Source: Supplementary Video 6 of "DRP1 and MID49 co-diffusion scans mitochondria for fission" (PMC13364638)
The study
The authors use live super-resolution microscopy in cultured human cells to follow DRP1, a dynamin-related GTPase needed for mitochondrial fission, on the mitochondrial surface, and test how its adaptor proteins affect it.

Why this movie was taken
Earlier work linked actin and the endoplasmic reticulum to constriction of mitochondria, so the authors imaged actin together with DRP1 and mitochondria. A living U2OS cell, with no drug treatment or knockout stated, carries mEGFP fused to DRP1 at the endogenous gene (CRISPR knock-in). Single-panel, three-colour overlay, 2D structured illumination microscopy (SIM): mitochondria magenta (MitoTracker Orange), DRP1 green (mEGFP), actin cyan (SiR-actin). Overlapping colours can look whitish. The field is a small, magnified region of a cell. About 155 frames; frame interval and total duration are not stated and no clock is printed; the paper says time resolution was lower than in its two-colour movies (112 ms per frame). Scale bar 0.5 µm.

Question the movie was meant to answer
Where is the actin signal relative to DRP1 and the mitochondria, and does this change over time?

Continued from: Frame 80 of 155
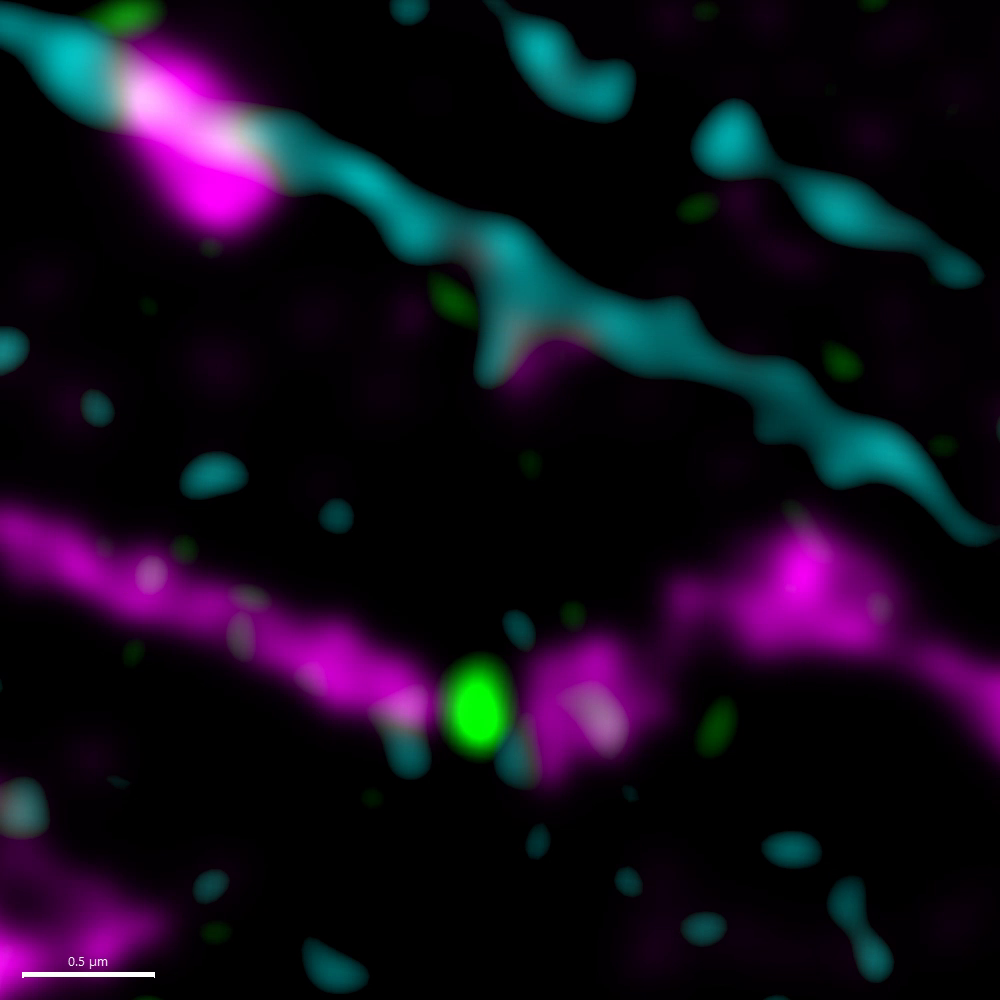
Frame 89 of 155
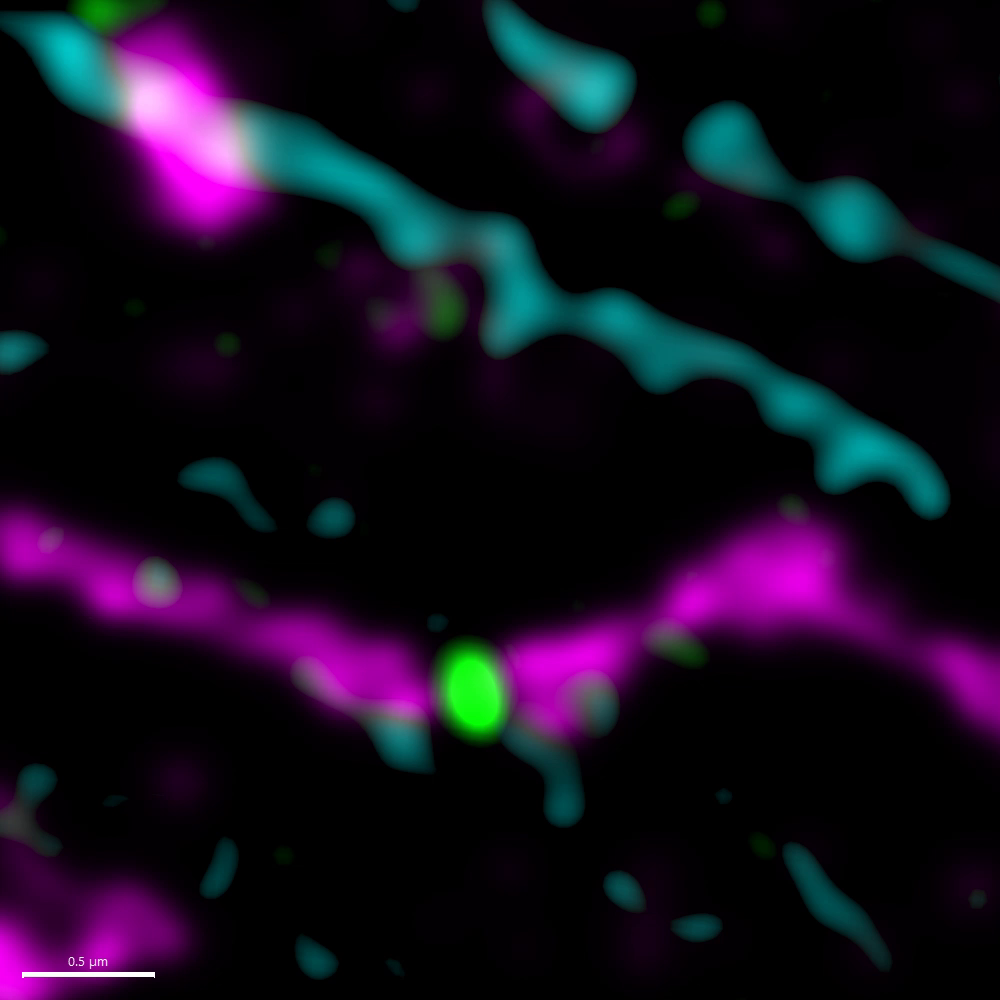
The second constriction reverses: the mitochondrial segment right of the main DRP1 assembly regains a clear MitoTracker bridge to the rest of the tubule. From about frame 82 the segment brightens, draws its lower end upward and elongates toward the bridge, which fills in by about frame 87. The earlier near-isolation was therefore probably stretching, matrix redistribution or defocus rather than scission, although rapid refusion cannot be excluded. The detached DRP1 cluster is gone by frame 81. A new one appears under the bridge from frame 83 and strengthens as continuity returns, so DRP1 arrival here does not accompany narrowing. Actin remains absent from this bridge.

At the main site the two tips draw together: the MitoTracker gap narrows from about 0.35 to 0.24 µm as the right-hand segment recovers its shape. DRP1 between them gains signal and reaches its strongest level so far, so recruitment is still adding to the assembly. Actin above it shrinks to a trace, whereas actin at its lower right flank extends away into a short strand, by polymerisation or sliding. Actin also lines the left tip's underside. Despite this turnover, DRP1 remains flanked rather than coated.

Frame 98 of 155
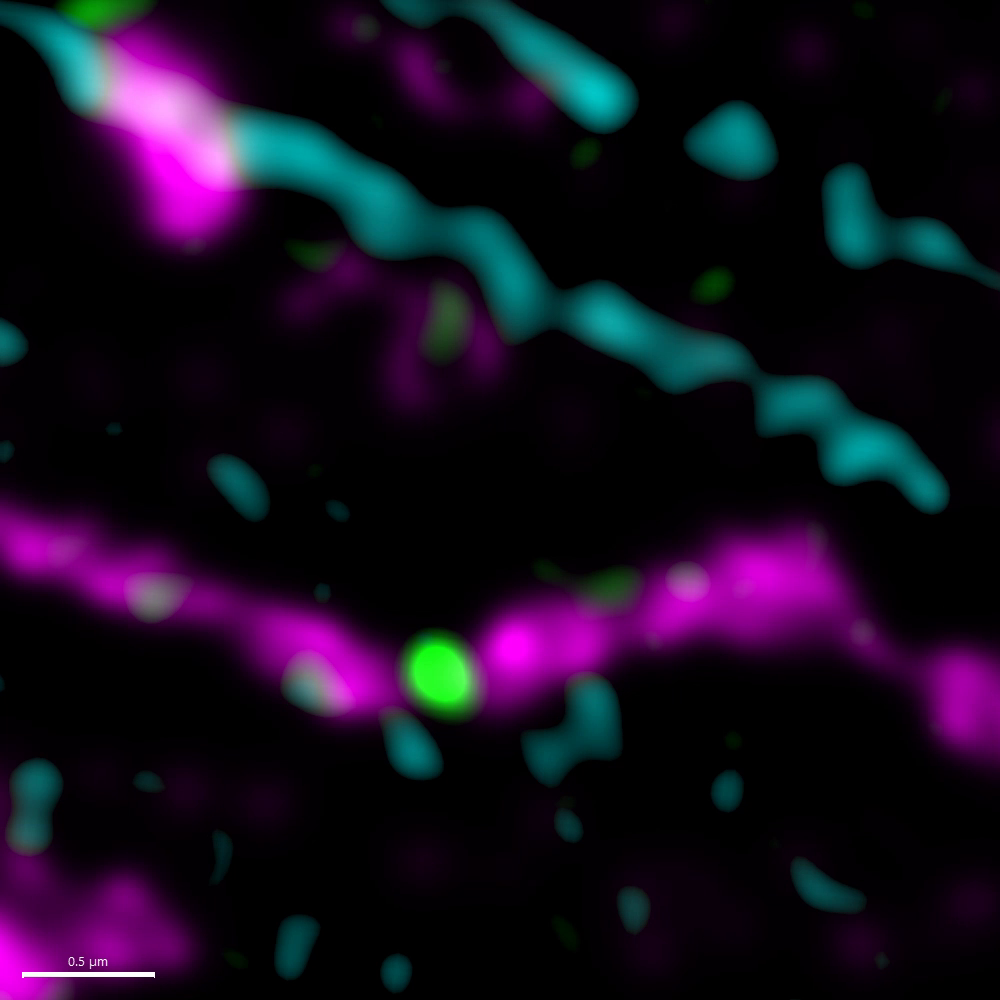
The main site shows its best evidence yet for a surviving neck. The MitoTracker-positive tips come within about 0.2 µm, and faint matrix signal passes through the DRP1 focus, peaking at roughly a quarter of tip brightness at frames 95–97. That is more than two separate tips should blur across this gap, so the matrix is probably still continuous, although tips overlapping in depth or a brief refusion would look similar. DRP1 peaks in signal near frame 91, tilts and stretches to frame 95, then rounds up to about 0.3 µm by 97 while losing about a fifth of its signal: some subunits have probably left. DRP1 and both tips shift about 0.1 µm left together, as a linked unit would.

The right-hand segment swings up into line with the tubule, its bridge continuous. DRP1 relocates around it: the cluster beneath fades, while a faint focus just off the upper edge reaches the surface by about frame 95 and persists with a tail, possibly fresh capture or a separate assembly entering focus. Beyond the large bulge, another link becomes thinner, with only faint DRP1.

Actin separates from the right tip as that tip lifts away, and the strand under the left tip breaks into two patches, one near DRP1's lower edge.

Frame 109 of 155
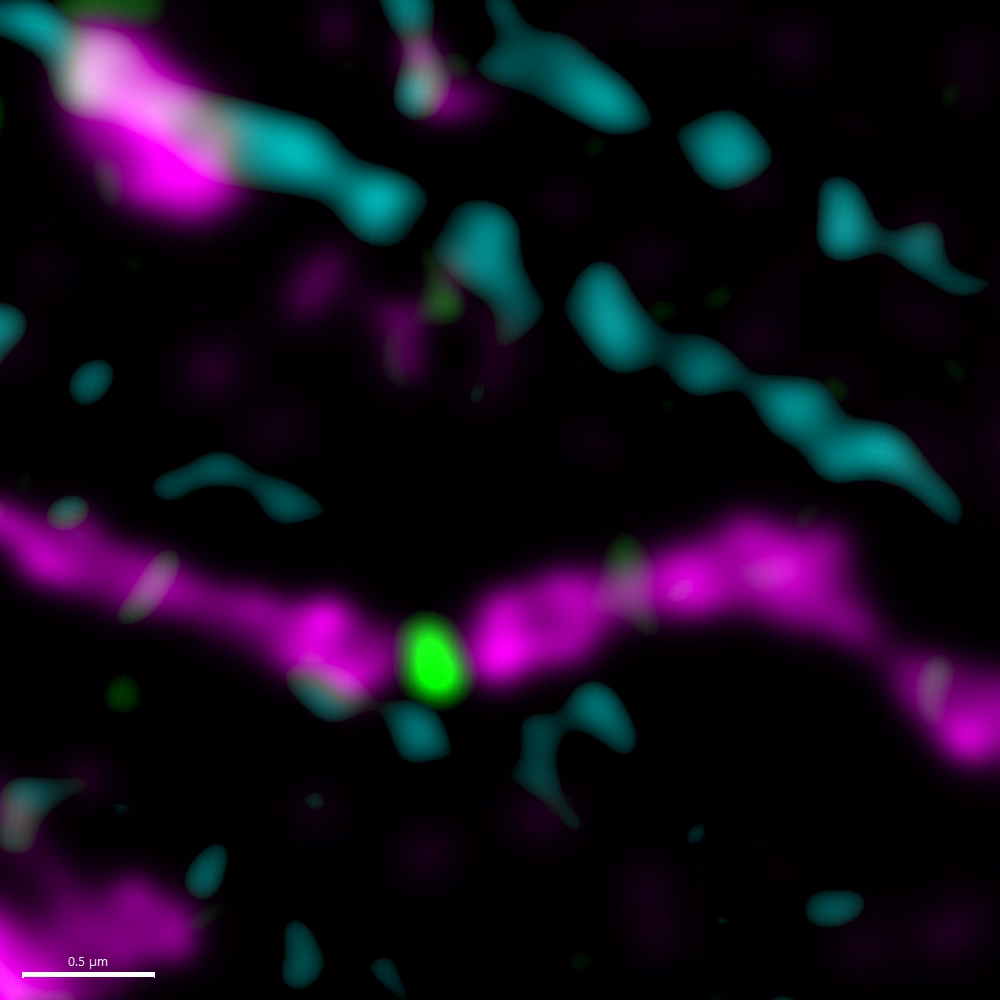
The main DRP1 assembly keeps its rounded shape, about 0.3 µm long with only slight reshaping, but slowly loses signal. The gap reopens slightly, to about 0.27 µm, and the faint MitoTracker link through DRP1 dims to near the limit of detection. A neck that is thinning or emptying of matrix would look like this, as would tips drawing apart after overlapping; scission still cannot be dated.

The second DRP1 cluster changes more. It lies lengthwise on the upper edge of the right-hand bridge until frame 103, turns across the tubule by 105, and spans much of its width by 109, probably by reorienting or exchanging subunits into a partial collar. The tubule is not constricting beneath it: MitoTracker signal along the bridge rises over the same frames and its width holds near 0.2 µm. Actin is not evident at this cluster. Farther right, the thin link beyond the bulge thickens, so its narrowing was reversible or focus-dependent.

One actin patch persists beneath the main DRP1 assembly, beside rather than over it. A patch above the left half lengthens into a strand about 0.6 µm long, clear of the membrane, while gaps open in the thick cable. Actin reorganisation is therefore not confined to DRP1 sites.

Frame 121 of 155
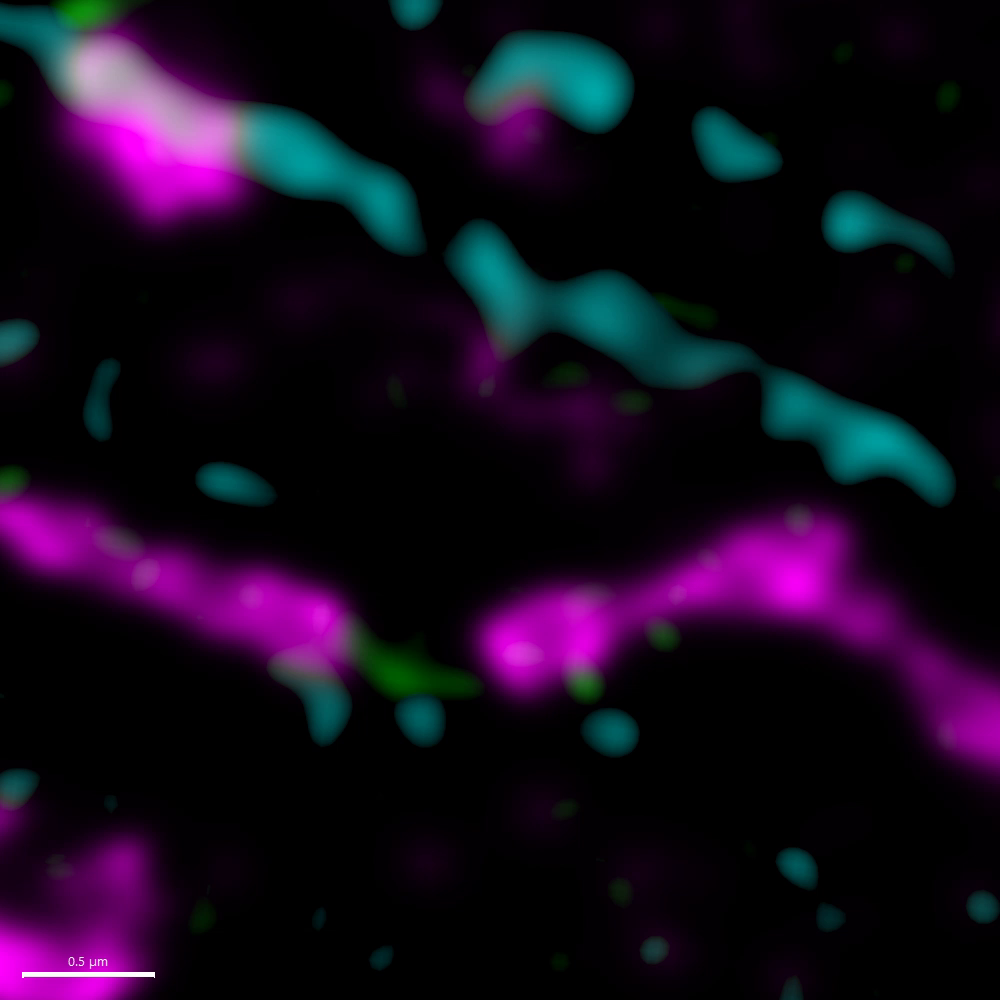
The long-lived site now parts, and this is the strongest sign of completed fission so far. DRP1 starts to lose signal by about frame 111; the left tip then snaps back about 0.1 µm between frames 113 and 114, and the last faint MitoTracker signal between the tips is gone by 115. A neck has probably given way, although a membrane thread without matrix could remain. DRP1 turns triangular by 115, flattens by 119, and by 121 is a faint strip along the gap, still touching the left tip. The gap reaches about 0.5 µm, mainly because the left tip retracts. GTP hydrolysis probably releases the subunits. DRP1 beside the compact mitochondrion brightens meanwhile, so bleaching or global defocus is unlikely.

Actin does not surge or coat the site: one patch comes to lie directly beneath DRP1 by 111, shortly before separation, and persists as DRP1 thins, while another stays under the left tip. This could anchor the site or be incidental.

The second DRP1 cluster loses its crosswise form by 115, leaving small foci along the lower edge of a slightly thinner but continuous bridge, so that partial collar dispersed without fission.

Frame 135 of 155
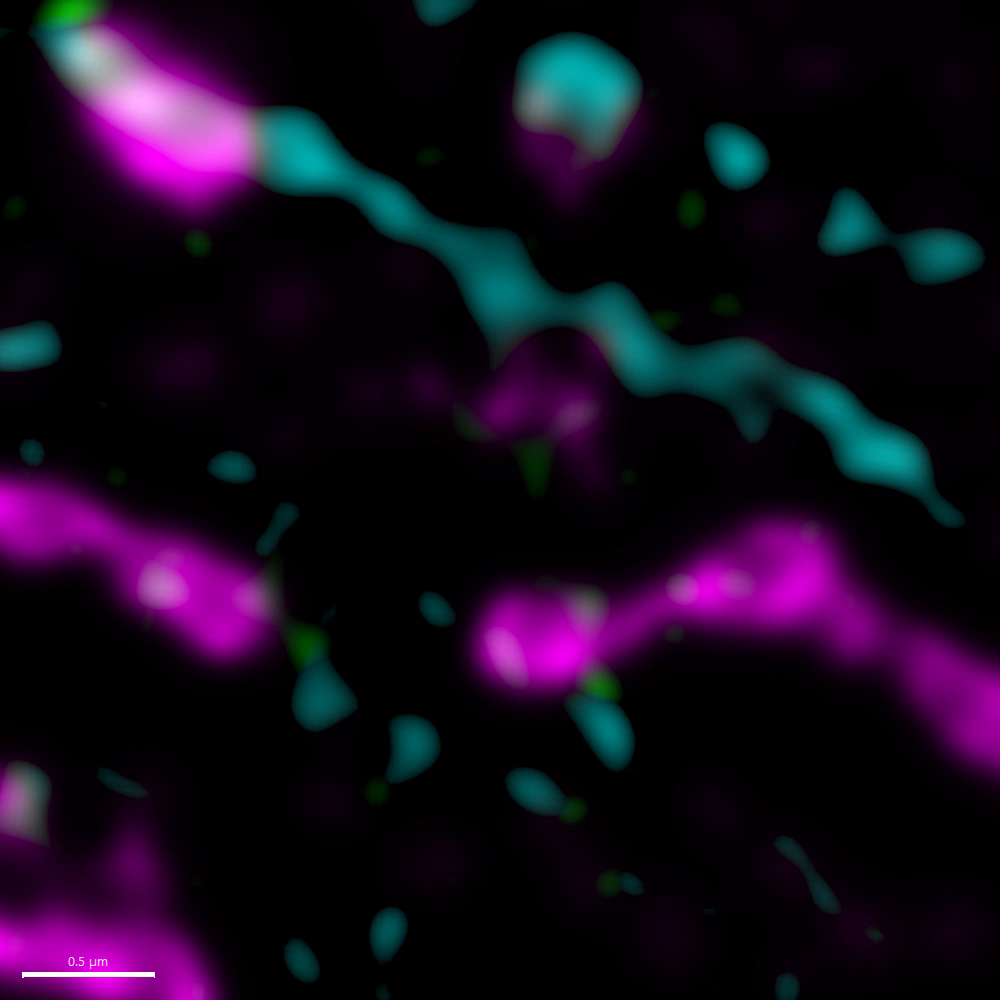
Fission at the long-lived site now looks complete: the two mitochondrial ends part as separate bodies, and the gap widens from about 0.5 to 0.8 µm. The left tip retracts in steps: slowly to frame 127, then about 0.1 µm at 127–128 and slightly less at 130–131, with little movement between or after, as if residual tethers or membrane threads give way one at a time. The DRP1 remnant travels with it, shrinking from a strip to a small focus just off that tip, so one daughter keeps the residual DRP1 while most has probably returned to the cytosol.

Actin follows rather than coats this remnant. Two patches below it join briefly around frames 126–128 and separate, then one abuts DRP1 from 130, consistent with anchoring or chance contact.

The right daughter's end rounds up beside a narrowed but continuous bridge. DRP1 gathers above it by 124 and ends as foci on opposite edges, possibly a partial collar, with actin touching the lower focus. Earlier narrowing here reversed, so fission is not assured.

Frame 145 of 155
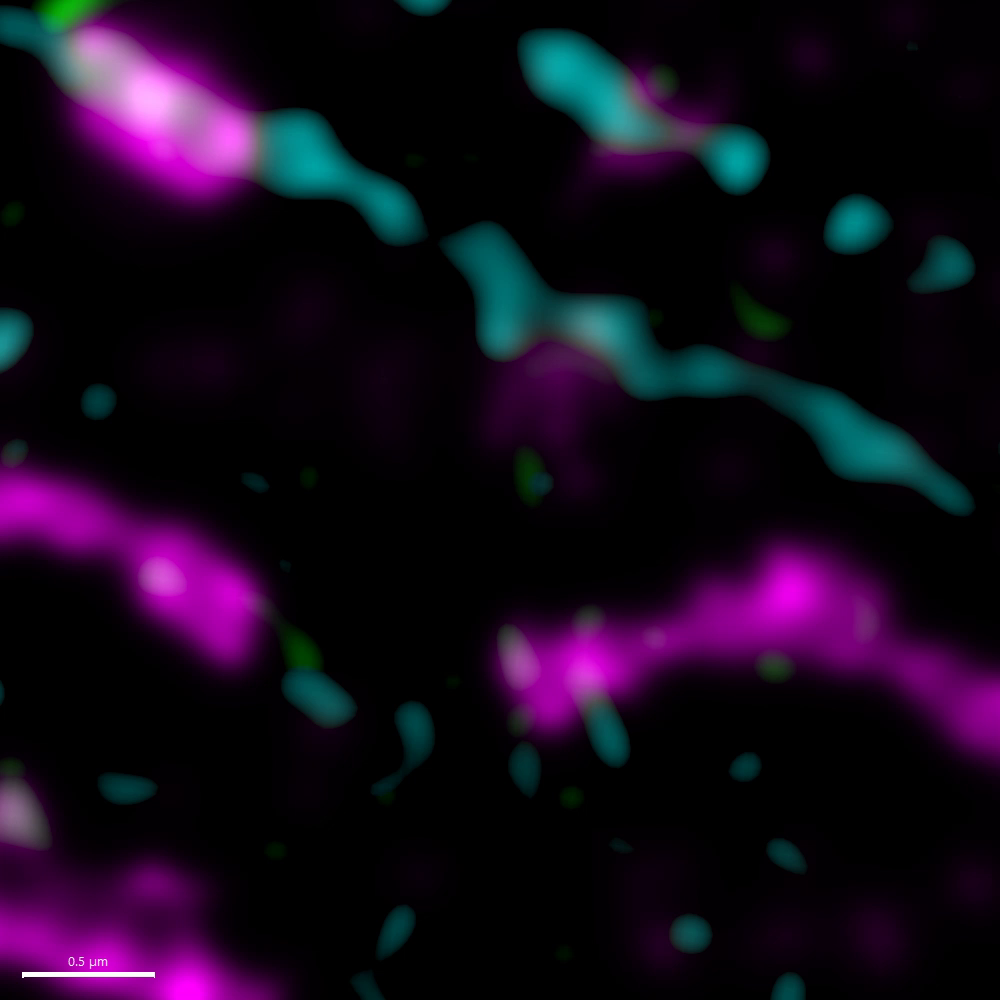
The right daughter mitochondrion shows no progress toward a second fission. The paired DRP1 foci at its neck are distinct through frame 138 and then weaken, the upper one clearly, but both are still present at 145, the lower now merging with an actin patch that reaches the mitochondrial edge. The suggested partial collar has therefore lost DRP1 without disappearing. Meanwhile the neck broadens slightly, from about 0.17 to 0.20 µm, and its matrix signal dips to about frame 143 and recovers by 145, so no lasting constriction follows; rotation of the tubule could contribute. Actin contact persists without visibly driving division here.

At the completed fission site, the daughters stay apart and the gap grows to about 0.95 µm, now mainly because the right end draws back. The DRP1 remnant persists as a tapered streak from the left tip to an actin patch, end to end rather than overlapping. It may mark residual membrane or a tether. The actin cable also breaks by 145, away from both DRP1 sites.

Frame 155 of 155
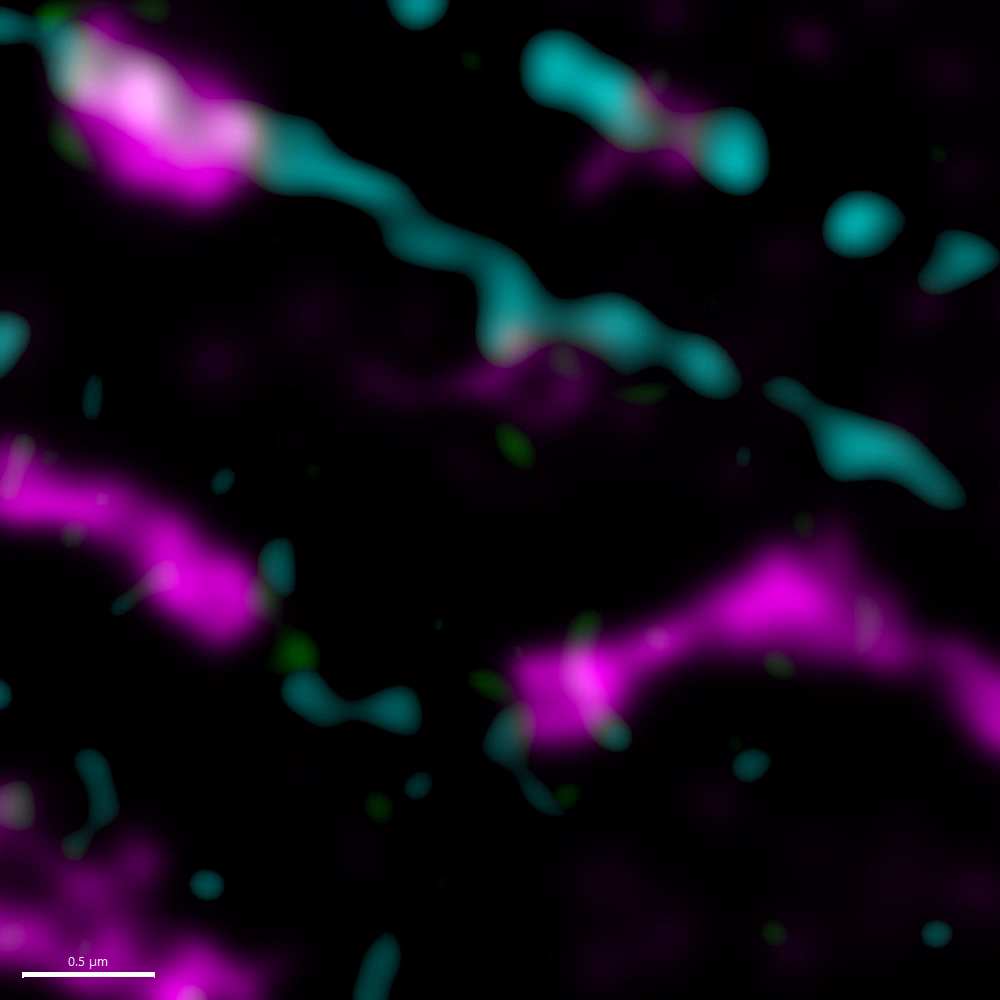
The right daughter mitochondrion rebuilds a crosswise DRP1 assembly. The two weakened foci link by about frame 147, the upper part strengthens, and by 151–152 a continuous band crosses the tubule with actin at its lower end; how much of the band over the mitochondrion is DRP1 or actin is unclear in the overlay. The band sits on the wider terminal bulb. The bridge beside it stays continuous and its MitoTracker signal rises through frame 154, so this may be renewed assembly before constriction, but no second fission is shown.

At the completed fission site, the gap settles near 1 µm. The DRP1 remnant is not simply decaying: it more than doubles in signal by frame 150, forming a streak that reaches the left tip, then shrinks back to a focus just off it by 155. New subunits, or DRP1 moving along residual membrane, could refill it; a remnant rotating into focus is also possible. Actin appears on its upper side, and the patch below joins another into a strand. Actin thus still borders DRP1 from separation through to the end, without establishing that it causes fission. The cable break closes by frame 147 and another opens by 153, consistent with local filament remodelling or focus changes.

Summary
DRP1 is recruited from the cytosol, assembles around a mitochondrion and uses GTP hydrolysis to help drive fission; in other work, actin and ER help narrow the tubule first. Here a bright DRP1 assembly already fills a 0.3 µm MitoTracker gap at frame 1, so initial constriction was missed. The assembly changes shape repeatedly and, after a dip at frame 25, roughly doubles or more in signal to a peak near 91, while the two tips move with it. Around frames 90–97 the tips come within about 0.2 µm and faint matrix signal passes through DRP1, which favours a surviving neck. DRP1 then declines, more steeply from about 111; the left tip snaps back at 113–114 and the matrix link is gone by 115. The gap reaches about 0.5 µm at 121 and, after further steps at 127–128 and 130–131, about 1 µm by the end. Matrix separation is therefore best placed at frames 113–115, although outer-membrane scission is not reported. A DRP1 remnant stays near the left daughter. Elsewhere, DRP1 clusters form and disperse on continuous tubule, and a second neck thins and recovers without division. Actin remodels throughout.

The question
The movie answers this partly. At the fission site, filamentous actin lies beside DRP1 and around the mitochondrial tips, with essentially none inside the assembly where it is clear of the mitochondrion (frames 1, 48, 80). The arrangement changes: actin crosses one tip at first, then patches and strands come and go at the flanks while DRP1 persists and grows. One patch comes to lie directly beneath DRP1 by 111, just before separation, stays as DRP1 disassembles (121), and actin still borders the remnant at the end (155). No actin surge accompanies separation. The movie cannot show whether actin constricts, anchors or merely passes nearby: it follows one event, misses its onset, projects depth, and makes actin and DRP1 hard to distinguish over mitochondria.

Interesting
1. DRP1 persists for over 110 frames, growing and then shrinking, before the daughters part. The faint matrix link at frames 90–97 makes a stalled neck more likely than separated tips held together, but overlap in depth is possible. The mEGFP tag may also slow disassembly: overexpressed GFP-tagged DRP1 forms unusually persistent assemblies (PMC7479153). Outer-membrane and matrix markers, with photobleaching of DRP1 or of matrix GFP on one side, would test subunit exchange and continuity.

2. The DRP1 remnant stays with the left daughter, between its tip and actin (121–155), and briefly refills around frame 150. In the same paper's Video 3, by contrast, both new tips keep a DRP1 focus; in other work residual DRP1 can also go mostly to one end (PMC4755738). It may mark leftover curved membrane or an actin-linked tether. Retention is clear here, but how often it is one-sided needs many events. Tracking remnants with outer-membrane and ER markers, with or without acute actin depolymerisation, would test this.

3. The right-hand neck nearly loses MitoTracker signal by frame 80, then recovers by 89. A DRP1 crescent lines it as thinning begins (about 52–67) but has detached before the thinnest point, and a later crosswise cluster (105–109) brings no narrowing. DRP1 may start a constriction that relaxes when it leaves, though stretching or defocus could explain the change. I am moderately unsure. Volumetric imaging with an outer-membrane marker, with and without acute DRP1 depletion, would distinguish these.

